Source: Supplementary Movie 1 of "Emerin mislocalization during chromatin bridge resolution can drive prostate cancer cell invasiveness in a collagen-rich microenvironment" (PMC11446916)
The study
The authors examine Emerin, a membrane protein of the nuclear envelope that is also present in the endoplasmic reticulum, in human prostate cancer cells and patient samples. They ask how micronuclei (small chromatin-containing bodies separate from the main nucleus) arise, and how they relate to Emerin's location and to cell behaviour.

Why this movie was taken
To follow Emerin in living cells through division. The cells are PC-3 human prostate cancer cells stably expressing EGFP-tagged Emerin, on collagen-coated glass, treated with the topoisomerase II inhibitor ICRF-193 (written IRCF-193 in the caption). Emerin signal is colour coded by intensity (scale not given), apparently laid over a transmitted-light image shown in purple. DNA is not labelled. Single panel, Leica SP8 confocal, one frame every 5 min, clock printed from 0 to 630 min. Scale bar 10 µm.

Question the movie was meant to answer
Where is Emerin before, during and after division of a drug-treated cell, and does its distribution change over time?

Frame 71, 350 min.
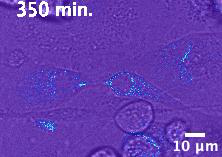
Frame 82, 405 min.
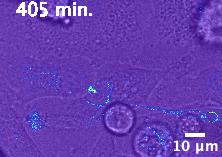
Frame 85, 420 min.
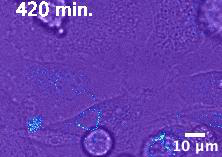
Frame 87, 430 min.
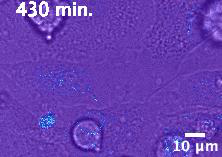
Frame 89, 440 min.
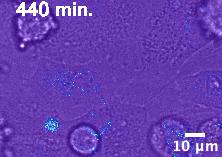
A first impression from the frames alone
The trailing end of the Emerin line seems pinned while the nucleus moves on, then lets go suddenly. Seen: at 375 min a bright Emerin line leaves the rim toward the sister. By 405 min it is about 40 µm long, but its free end has stayed in roughly the same place, beside a smooth round cell, since 375 min; only the nuclear end has advanced. The free end then advances quickly between 410 and 415 min. Inference: this is a loaded tether that releases, and its narrow, bright form continuous with the rim could be drawn-out nuclear membrane or bridge remnant rather than ordinary ER in a retracting tail. The two halves of one bridge would then have opposite fates: a 40 µm thread on one daughter and a compact body on the other.

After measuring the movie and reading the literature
Lagging thread end probably belongs to stretched bridge
In one dividing cancer cell, the far end of a glowing thread stays nearly still while the nucleus moves away and then abruptly shortens, but the authors' own clearer picture of the same cell suggests the thread is half of a DNA bridge still joined to the sister cell for the first part of that time.

The movie cannot by itself show whether the thread's end was free, because DNA and adhesions are unlabelled and my test for a link to the sister was positive only at 365 and 370 min. It was not above null from 375 to 390 min, and unreliable later. Everything below concerns one division.

Seen: while the fast daughter's nucleus moves about 30 µm between 375 and 410 min, the far visible end of its Emerin line moves about 8 µm and wanders. The line lengthens from about 11 to 34 µm, not 40. At 415 min its visible end is about 15 µm nearer the nucleus.

Against a simple pinned tether: colour is stored in 16-pixel blocks, and one edge coincides with the supposedly fixed end. Background registration failed, so fixation to the substrate is not proven. When the distal part vanishes, the bead on the line hardly moves and does not brighten. The sister's tip fades over the same interval, as a break would predict, but so does an unrelated neighbour's rim, as local defocus would. Transmitted-light sharpness did not fall. The round cell moves away, so it is not the anchor.

The source paper uses this division as Fig. 3a, top row. At 365 min two bright stubs face each other across a thin link. At 390 min Emerin continues past the movie's apparent end as a dotted line toward the sister, with a neighbour overlapping. The authors label these frames chromatin bridge elongation and 410 min resolution. I therefore read the end, at first, as a bright-to-dim transition along a bridge held by both daughters (about 75%). The reader's idea that the line is bridge or nuclear membrane is favoured, not proven; a separately pinned free end is not supported.

This resembles known behaviour: chromosome bridges, including ICRF-193-induced ones, stretch into taut and slack parts and break in the taut part (23 of 25), with actomyosin required (PMC7347108).

Opposite fates are untested: the fast daughter leaves the frame, and the authors arrow bodies in two cells at 560 min. Movie 2 shows a body on one daughter and a tail on the other (1 of 1), but no held end releasing was seen in any of three other movies.

What is left is the end's kinetics in one cell and an unproven anchor after the break. Overall: most likely an ordinary stage of bridge resolution, already illustrated by the authors.

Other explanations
1. About 12%: ER-filled rear tail or retraction fibre held by adhesion, then released. For: movie 2 shows a tapered tail for hours; no link above null in the movie at 375-390 min. Against: narrow line starting at the rim, aligned with the sister's half at 365 and 390 min in Fig. 3a. No ER marker.
2. About 13%: broken bridge remnant independently held by substrate or a neighbour's edge, then released. For: visible end stays for 3-4 frames after 390 min, near a neighbour's edge at 405-410 min. Against: break time unknown, end poorly located, no drift reference, no adhesion marker.
3. Artefact contribution, not exclusive: chroma blocks sharpen the end at x = 144; focus change could sharpen the 'release'. Transmitted-light sharpness does not fall at 415 min (15.0 to 15.6), which speaks against a global focus jump. The thread itself is also in Fig. 3a.
4. Pinned by the round cell: disfavoured, since it moves away.

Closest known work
PMC11446916 (source, opened): same cell and thread, read as bridge elongation and resolution. Left over: the kinetics of the end.
PMC7347108 (Umbreit et al. 2020; opened, passages read): nearest mechanism. GFP-BAF chromosome bridges, including ICRF-193-induced ones, stretch non-uniformly in interphase, with breakage in the taut segment in 23 of 25 cases; slack part retracts; needs actomyosin; large focal adhesions nearby. Same: stretched bridge between migrating daughters, abrupt end. Differs: BAF not Emerin, other cells. Left as new: only an Emerin view, n = 1, and an unproven local anchor.
PMC12528419 (opened, passages read): daughter nuclei joined by bridges are under tension in cytokinesis; no late rear thread in the passages read.
PMC4644230: tried, not in the open collection. PMC10131833: search abstract only.

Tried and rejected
Automatic end tracking: unstable at 390-405 min. Colour kymographs: biased by chroma blocks. Background registration: inconclusive. Link test between halves: straight corridor positive at 365, weak at 375; best-path version positive at 365 and 370, not above null at 375-390, unreliable later. It does not confirm from the movie that the bridge is intact at 375-390 min; that part rests on the figure. Focus: no drop in transmitted sharpness at 415 min, but an unrelated neighbour's rim dims, so local focus change stays open. Bead brightening expected for simple recoil: came out negative. Searches found no paper on a pinned Emerin thread.

